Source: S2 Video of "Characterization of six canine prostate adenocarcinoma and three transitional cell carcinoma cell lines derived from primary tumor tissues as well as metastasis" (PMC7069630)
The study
The authors profile nine cell lines derived from dog prostate and bladder tumours, looking at cell type markers, cell shape, growth, drug sensitivity and COX-2, and compare them with the original tumour tissue where it is available.

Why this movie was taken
It is part of the basic description of how each line grows; there is one such movie per line. This one shows Adcarc0846, from a primary prostate adenocarcinoma of a dog. The cells are untreated and carry no fluorescent label; the image is greyscale transmitted light (the exact contrast method is not stated). Cells were seeded at 7,500 per well in a 96-well plate and kept under constant culture conditions on a live cell imaging microscope at 100x magnification. There is a single panel showing one fixed position, with a picture every 15 min over a stated 72 h; the printed clock (days:hours:minutes:seconds at the end) runs from 0 to about 69 h 15 min. Scale bar 100 µm.

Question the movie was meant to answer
What do the cells of this line look like, and how do they grow and arrange themselves on the well bottom over about three days?

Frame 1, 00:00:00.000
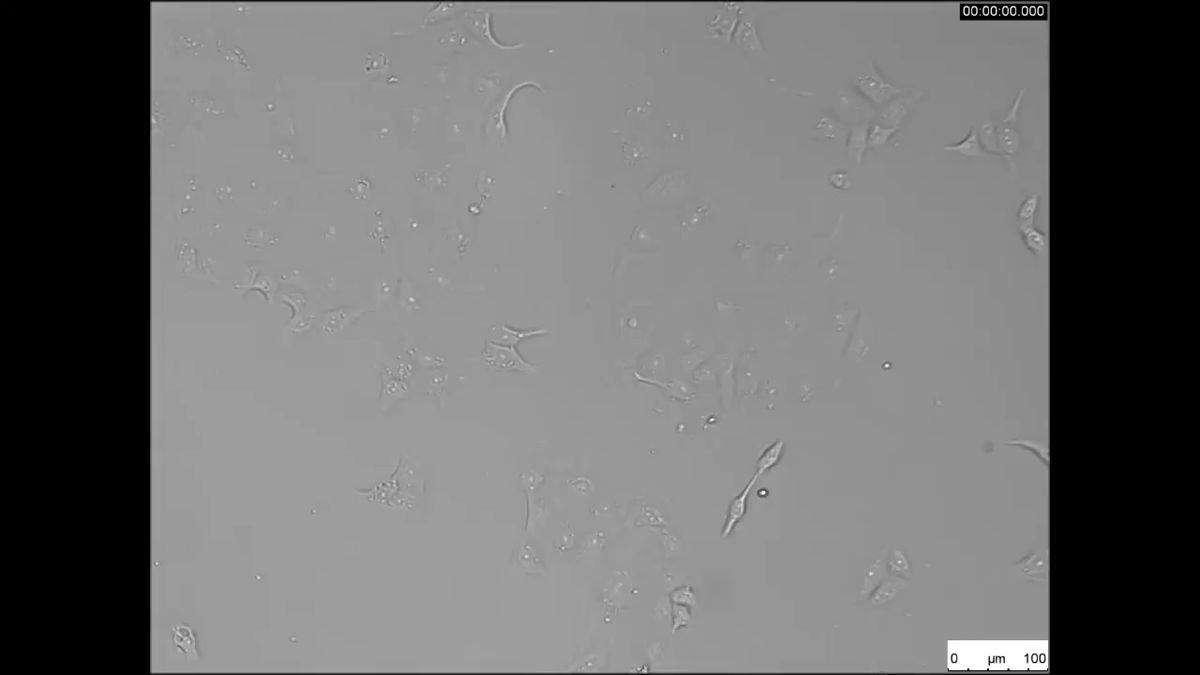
These are carcinoma cells from a dog's primary prostate tumour, growing without drug on plastic. An epithelial tumour cell in culture grips the substrate through integrin adhesions, spreads by pushing out an actin-driven lamella, and may bind its neighbours through junctions such as those built on cadherins. How strongly it holds them, against how readily it crawls, decides whether a line grows as cohesive sheets or scattered cells. Three days of undisturbed culture will test that balance, along with how fast division fills the free surface.

The cells have already attached and spread, so the clock starts well after seeding. Most sit in loose islands of a few to a few dozen, with wide bare areas between. Many are so thin that their margins almost vanish and only nucleoli and granules around the nucleus give them away; the granules are probably lysosomes, lipid droplets or other vesicles. Shape varies: beside these flat polygonal cells are crescents, cells with drawn-out processes, and a spindle-shaped pair joined by a thin strand, either daughters still linked after division or two cells touching by their tails. The few small, round, refractile bodies are probably dead cells or fragments. I see no clear mitotic figure yet.

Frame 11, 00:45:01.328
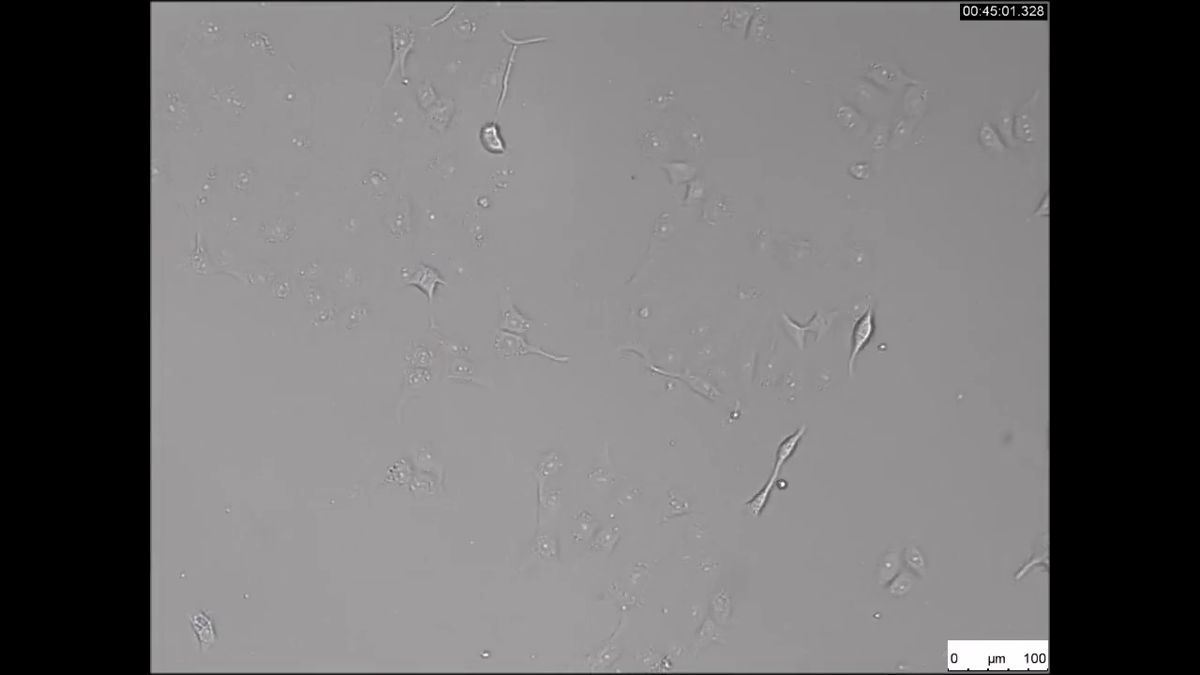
The tumour cells are reshaping within minutes, so the flat state is a balance between spreading and actomyosin contraction rather than a resting form. The curved cell at the upper island straightens into a spindle, then draws out a long tail, and by 45 min its body is compact and refractile with the tail still stretched toward a neighbour's process. Its body has probably released its adhesions while the tail holds on; this could be rounding before mitosis, simple retraction or early death, and later frames must decide.

In the island to the right, two single flat cells thicken by 15 min, one beneath an arched edge and one as a raised block, and at 30 min each place holds two bodies. The first pair is joined by a narrow bridge and is flattening again by 45 min. One body becoming two fits cytokinesis and respreading with little rounding, so the line is probably already dividing, though I see no round metaphase stage and no chromosomes. Nearby, another cell thickens into a spindle within the last 15 min. The earlier spindle pair stays linked, and the shared displacement of all cells is stage drift, not migration.

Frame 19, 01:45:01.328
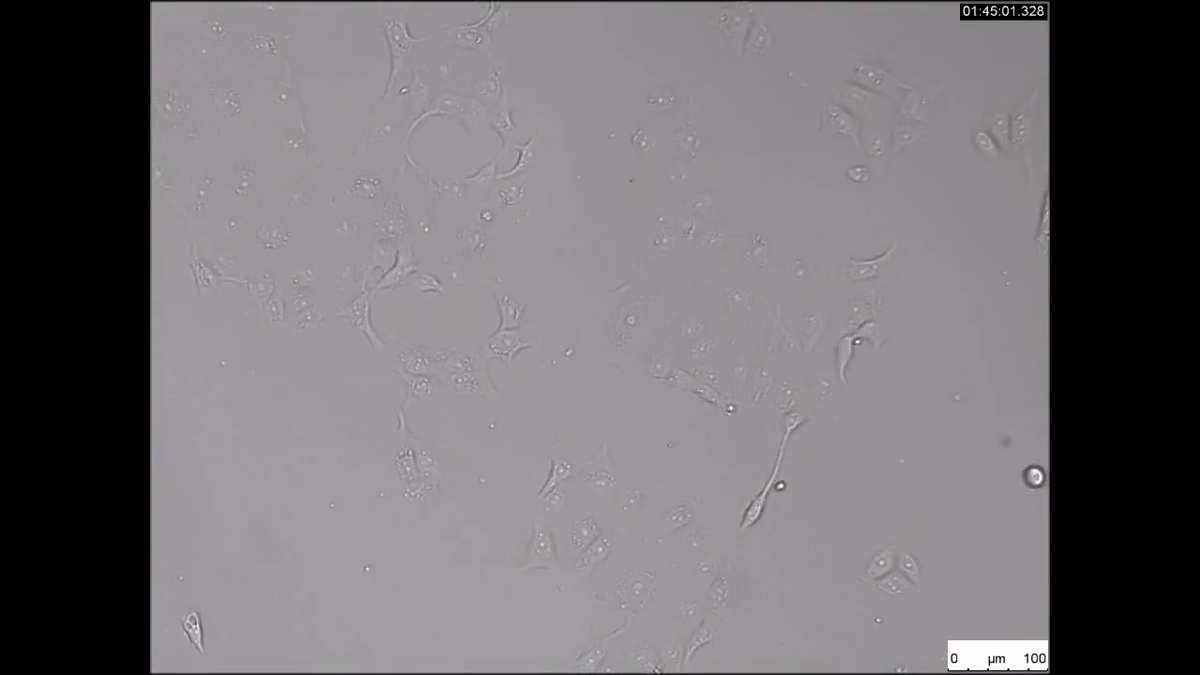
The tumour cells are dividing within their loose islands and pulling the islands into connected contours. Two cells of the right-hand island are single thick spindles at 1:00, paired refractile bodies at 1:15, and two flattening cells each by 1:45. One spindle giving two cells is best read as cytokinesis with little rounding, though chromosomes are unresolved. The compact cell with the long tail did not die either: at 1:00 spread bodies occupy its place among other thickened cells, so it probably divided too.

In the upper island, a round opening with a smooth rim appears by 1:30 just where those thickened cells had drawn in, so their contraction probably opened the thin sheet beside them. In the island below, cells reflatten around a second bare space; there, spreading cells may simply be bridging plastic that was already bare, and the low contrast cannot tell which. The concave rims suggest actomyosin tension held at a few adhesion points.

In the central pair, the long tail thins and withdraws, seemingly leaving a fragment. A cell at the field margin, elongated at 1:30, is now a sphere, a candidate for mitotic rounding, though detachment is possible. The spindle pair remains tethered.

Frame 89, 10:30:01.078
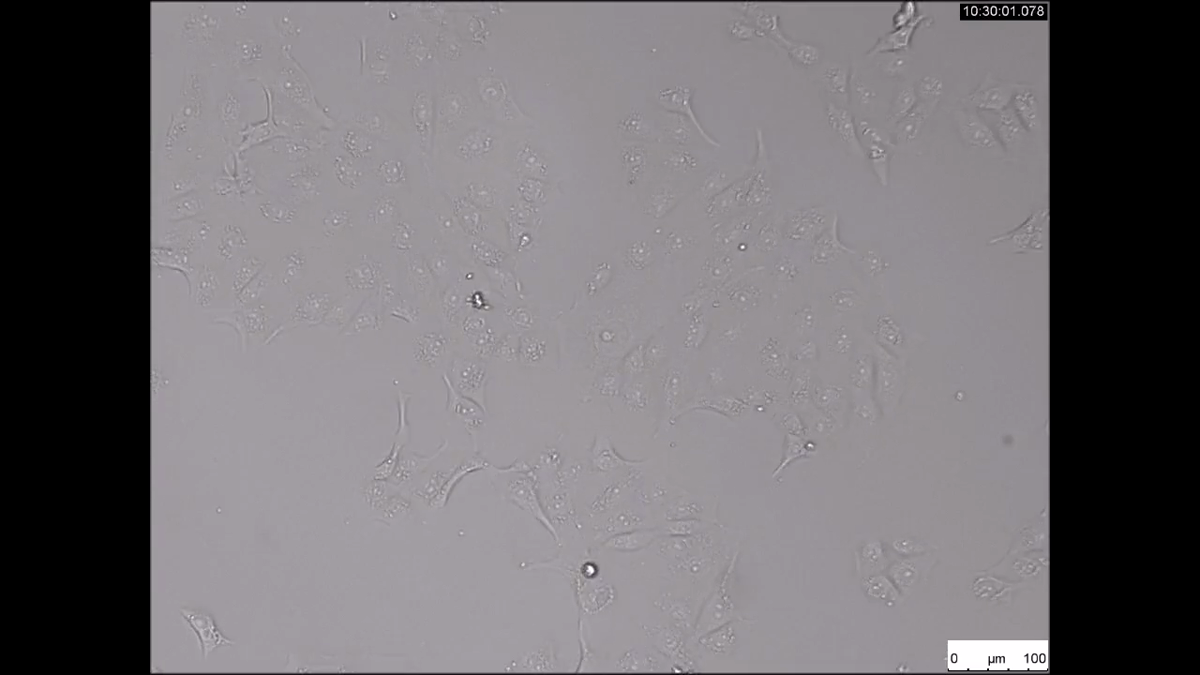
The tumour cells are multiplying as well as spreading. An isolated trio on bare plastic shows this: one member thickens by 4:45, is paired at 5:15, and four flat cells stand there by 7:00 with no newcomer crossing the open ground. A bright round doublet between the islands at 3:00 has become flat cells by 4:00. The bipolar cell that spans the gap between the lower groups from about 5:00 rounds by 8:30 with its long tail still attached, splits at 9:45, and has flattening daughters by 10:15. The lower cell of the spindle pair is drawn up to the island margin, becomes a bright sphere at 9:30, and leaves two bodies by 10:00. Chromosomes are unresolved, but these are divisions by shape.

Both smooth-rimmed spaces close, and another rounded opening in the upper island, sharply rimmed from about 7:00, is gone by 9:00. Such reversible gaps favour a thin sheet pulled open by contraction and resealed by spreading.

At least two cells apparently die. Clusters of bright blebs, present by 5:00 and 7:00, condense into refractile remnants, the second rounding into a dark sphere by 9:15. That suggests apoptosis, though the pathway is unproven. The sphere at the field margin looks two-lobed at 2:00 and then leaves view.

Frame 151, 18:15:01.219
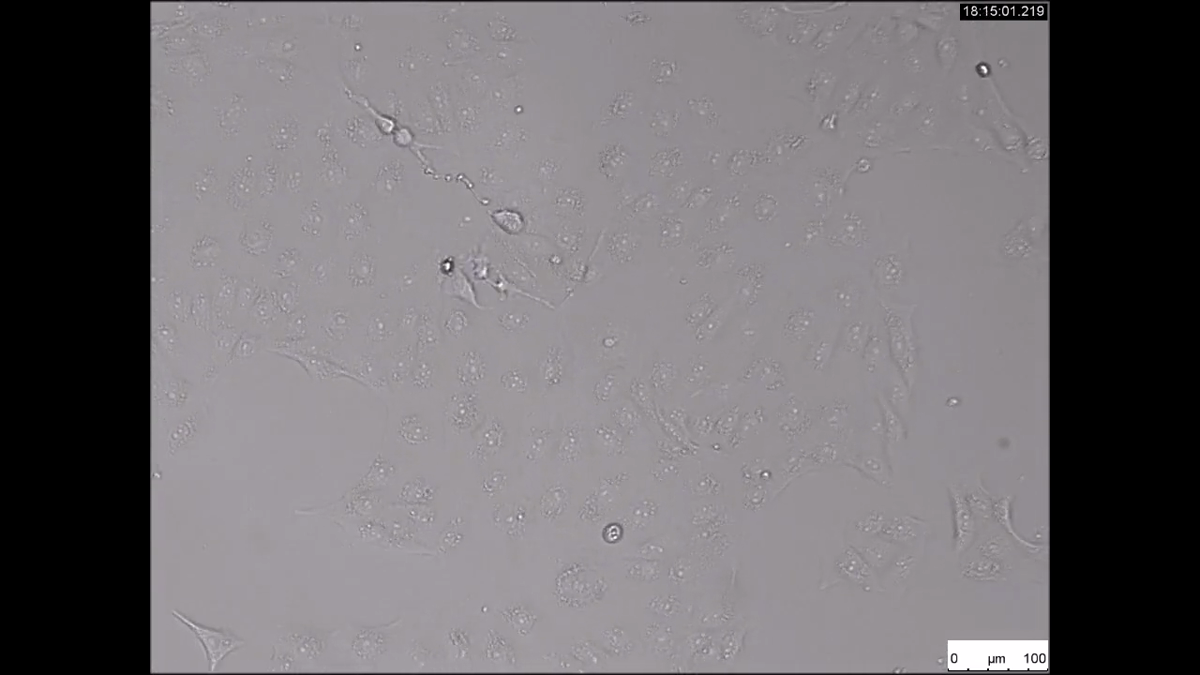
The tumour cells are merging their islands into one very thin sheet by spreading and dividing. The bare strip between the middle and lower groups fills by about 13:00, and the concave margin on the far side advances and largely flattens by 18:15, leaving nucleoli and granules rather evenly spaced. Division visibly adds cells: thick spindles at 11:30 are paired at 11:45 and flattening by 12:00, and another runs through the same steps from 12:45 to 13:15. In a fixed area of about 0.45 mm², a rough count of cell bodies rises from about 135 at 9 h to 175 at 18 h, some of it perhaps by immigration.

Inside the sheet, single cells still lose grip. An oval body appears by 14:00 trailing a tail that is clearly beaded by 17:00. Such pearling probably means a membrane tether has lost its internal cytoskeletal support while staying anchored at its far end. There another cell rounds by 18:00 and is two-lobed at 18:15, a likely division.

The dark sphere by the lower group, which condensed from a blebbing cell at about 9:00, stays round, swells slightly and shows bright inclusions. It is therefore most likely a dead remnant, not a cell held in mitosis. A second dark sphere, at the upper margin, rounds up from a refractile, blebbed body by 16:30 and is probably another.

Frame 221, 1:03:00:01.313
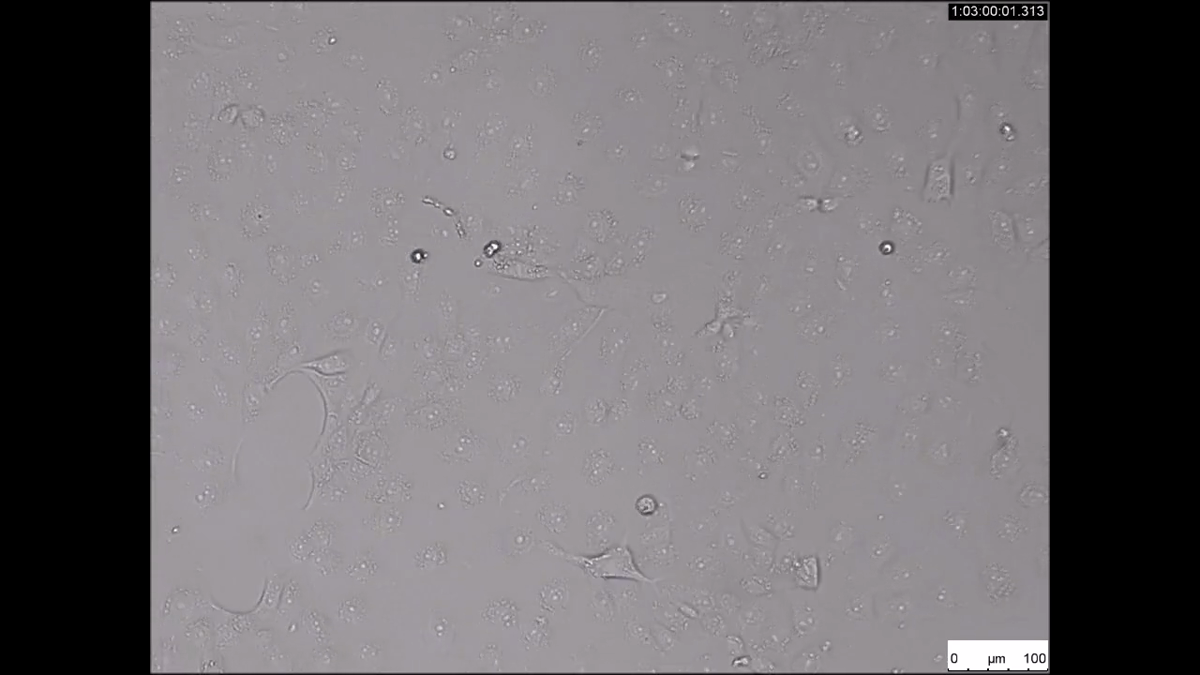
The tumour cells are turning the joined islands into a near-continuous sheet, closing the remaining bare plastic from several sides. The large space at one flank keeps its smooth concave rim from 19:45 to 25:30, then is a narrow oval by 27:00 with thin cells on its far side too. That fits lamellar spreading with rim tension, although a true purse-string cable is only a guess. Crowding has not fixed their shape: a large flat cell draws into a spindle by 24:00, and an angular cell stands out at 27:00.

Division keeps adding cells. Beside the beaded tail, pairs at 18:15 and 18:30 flatten by 19:15, leaving a small oval opening between them that closes by 19:45. Two more refractile pairs at 25:30 have flattened by 27:00, when a new pair stands nearby.

Losses continue. The oval body flattens into a granular patch by 19:45, stranding its beads as fragments; blebs appear at about that place at 22:30, perhaps from the same cell, and condense into a dark remnant by 25:30. Elsewhere a cell that is compact at 23:00 and blebbed at 24:00 becomes a smooth sphere by 25:30. Both fit apoptosis. The old sphere persists unchanged, as a dead remnant would.

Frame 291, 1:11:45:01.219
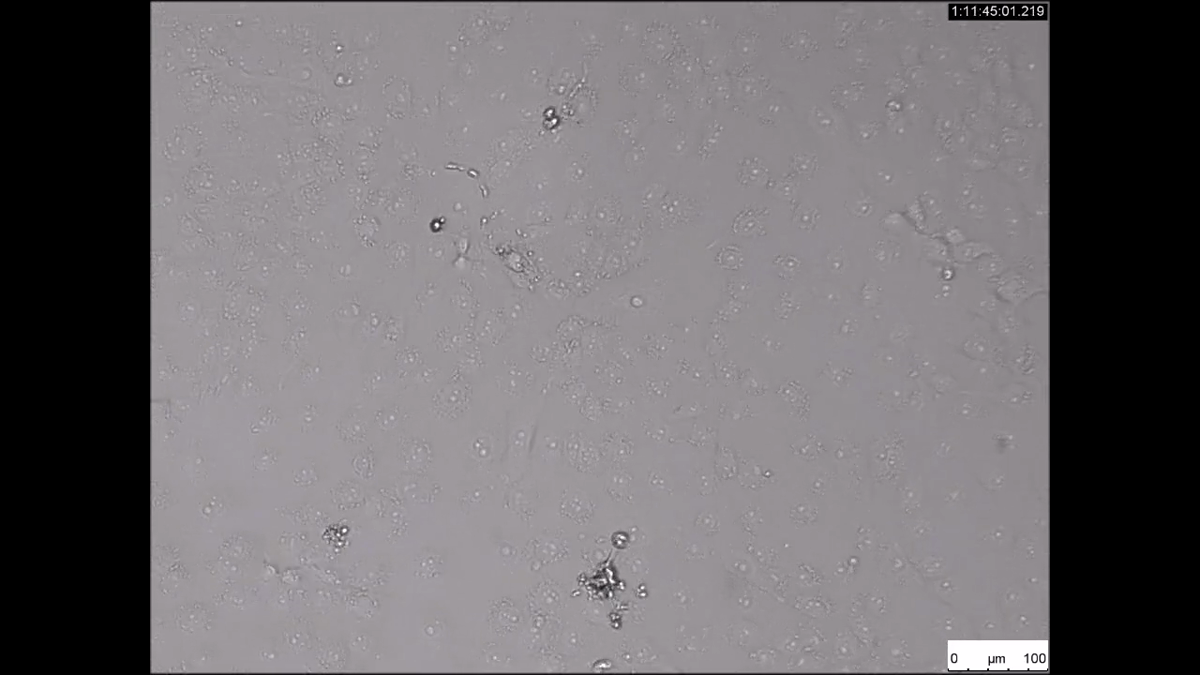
The tumour cells now cover nearly all the plastic, and they both gain and lose members while the sheet seals. The large flank space shrinks to a small arc by 28:30 and is almost gone by 29:45. Brief arcs at the opposite margin (29:45, 34:15) and thickened cells there at 35:45 show that the sheet remains under tension. Refractile pairs at 31:15 and 32:45 have vanished into flat cells by the next samples, as dividing cells did earlier.

The large angular cell beside the old sphere becomes a mass of refractile blebs within 15 min, at 27:15, then stays put for eight hours, shrinking and shedding a few fragments. So abrupt a collapse fits apoptosis, with membrane blebbing driven by actomyosin; its remaining tethers probably anchor it, and neighbours do not visibly clear it. Two more cells, one above the beads and one in the lower sheet, bleb by 34:15.

Next to the beads, a cell rounds among debris by 30:15, is four-lobed at 30:30 to 30:45, and stays as two joined lobes until 33:00. The lobes then become unequal, and a single granular flattened patch remains by 35:45. Typical pairs here flatten within half an hour, so this looks abnormal: a failed, perhaps multipolar division, or a living cell rounding beside a dying one.

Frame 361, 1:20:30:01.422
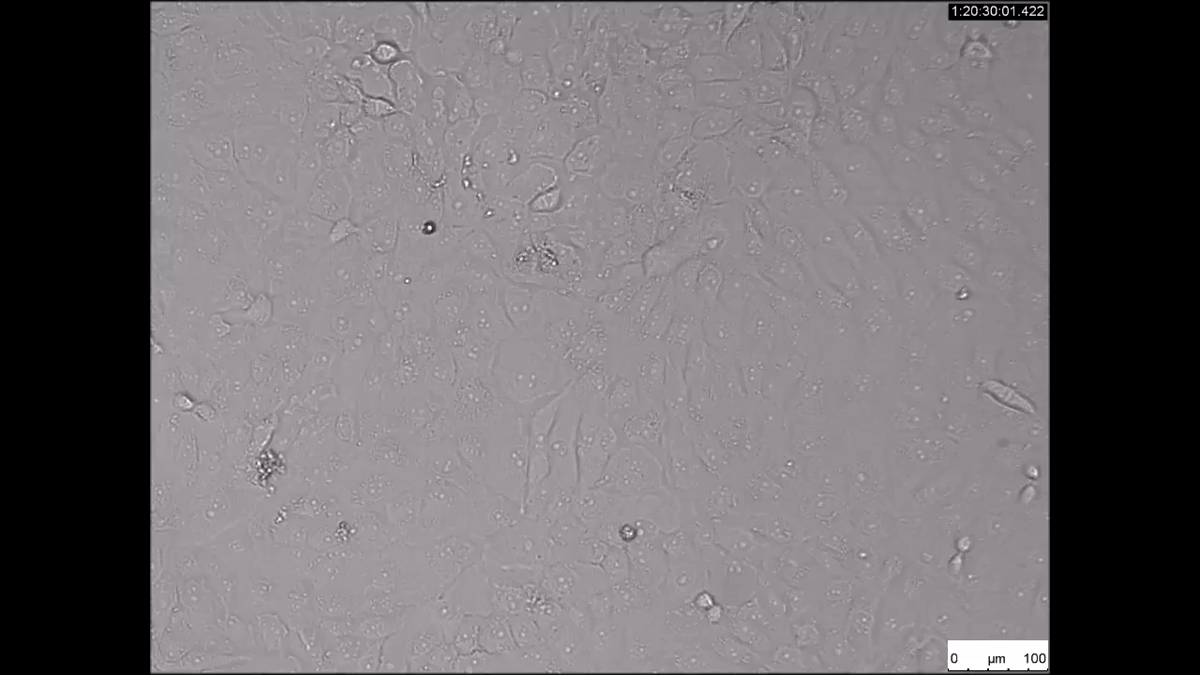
The tumour cells have filled the surface and are now packing, dividing and straining against one another, so their shapes differentiate again. From about 41:30 outlines emerge, first near the upper margin, and by 44:30 much of the sheet shows ridged borders and spindles. In the middle, faint seams at 35:45 become a bundle of long parallel cells. Crowding and contractile tension probably thicken the edges, though a small focus change could add contrast.

Division feeds the crowding. A cell round from 36:30 to 37:00 is a refractile pair at 37:15 and two flattening cells by 37:45. At 43:00 a cell arches up beside the old sphere; it is paired at 43:30 and flat by 44:00, and an arched cell in the left-hand sheet does the same. Such arching, which could pass for transient tension, is thus incomplete mitotic rounding. Several pairs stand in the sheet at 44:30, with chromosomes still unresolved.

Dead material now comes loose. The blebbed mass compacts into a granular cluster by 40:00, and from 43:00 it glides over the living sheet, covering nearly 300 µm in 90 min to reach the opposite part of the field. At about 3 µm per minute it has probably detached and is being swept along, rather than cleared by its neighbours. The old sphere persists unchanged.

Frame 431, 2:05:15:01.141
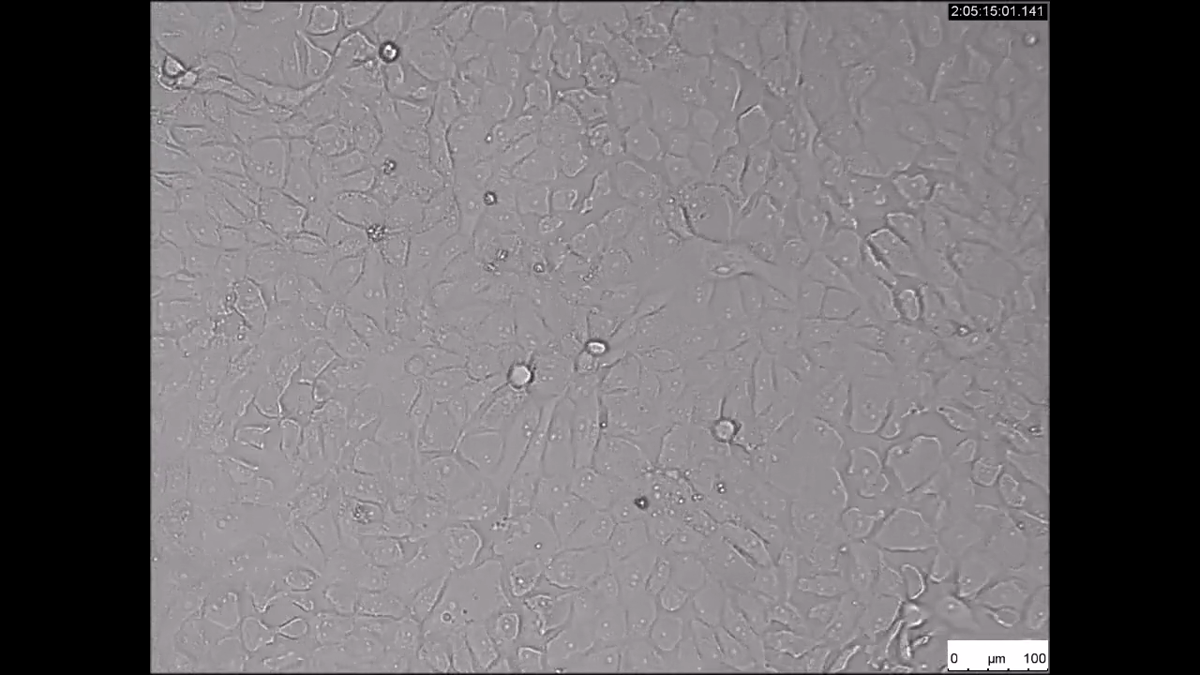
The tumour cells are taking on a crowded cobblestone, the most epithelial arrangement so far. Polygonal borders spread from the upper and one lateral margin by 50:15 to most of the sheet by 53:15. Packing probably makes the cells taller and their contacts steeper; cadherin junctions may help, but are not shown. The progressive spread makes a focus change an unlikely sole cause.

Dividing cells now round up more completely. At the edge of the long parallel bundle, an arched cell at 51:15 is a pair at 51:30 and flat by 51:45; lower in the sheet, a cell round at 51:30 is paired at 51:45 and flattening by 52:15. Another cell near the bundle behaves differently. It is bright and thick by 50:45, spherical with fine retraction fibres from about 51:30, and still undivided at 53:15, far longer than its neighbours take. Mitotic delay is likely, although partial detachment or early death remains possible.

Turnover continues. The gliding granular cluster reaches the lateral margin at 44:45 and is out of view by 45:00, so it was swept away rather than engulfed. Another granular patch scatters over hours, perhaps partly taken up by neighbours. A cell near the old sphere fragments after 48:45; the sphere itself has shrunk, as a dead remnant might.

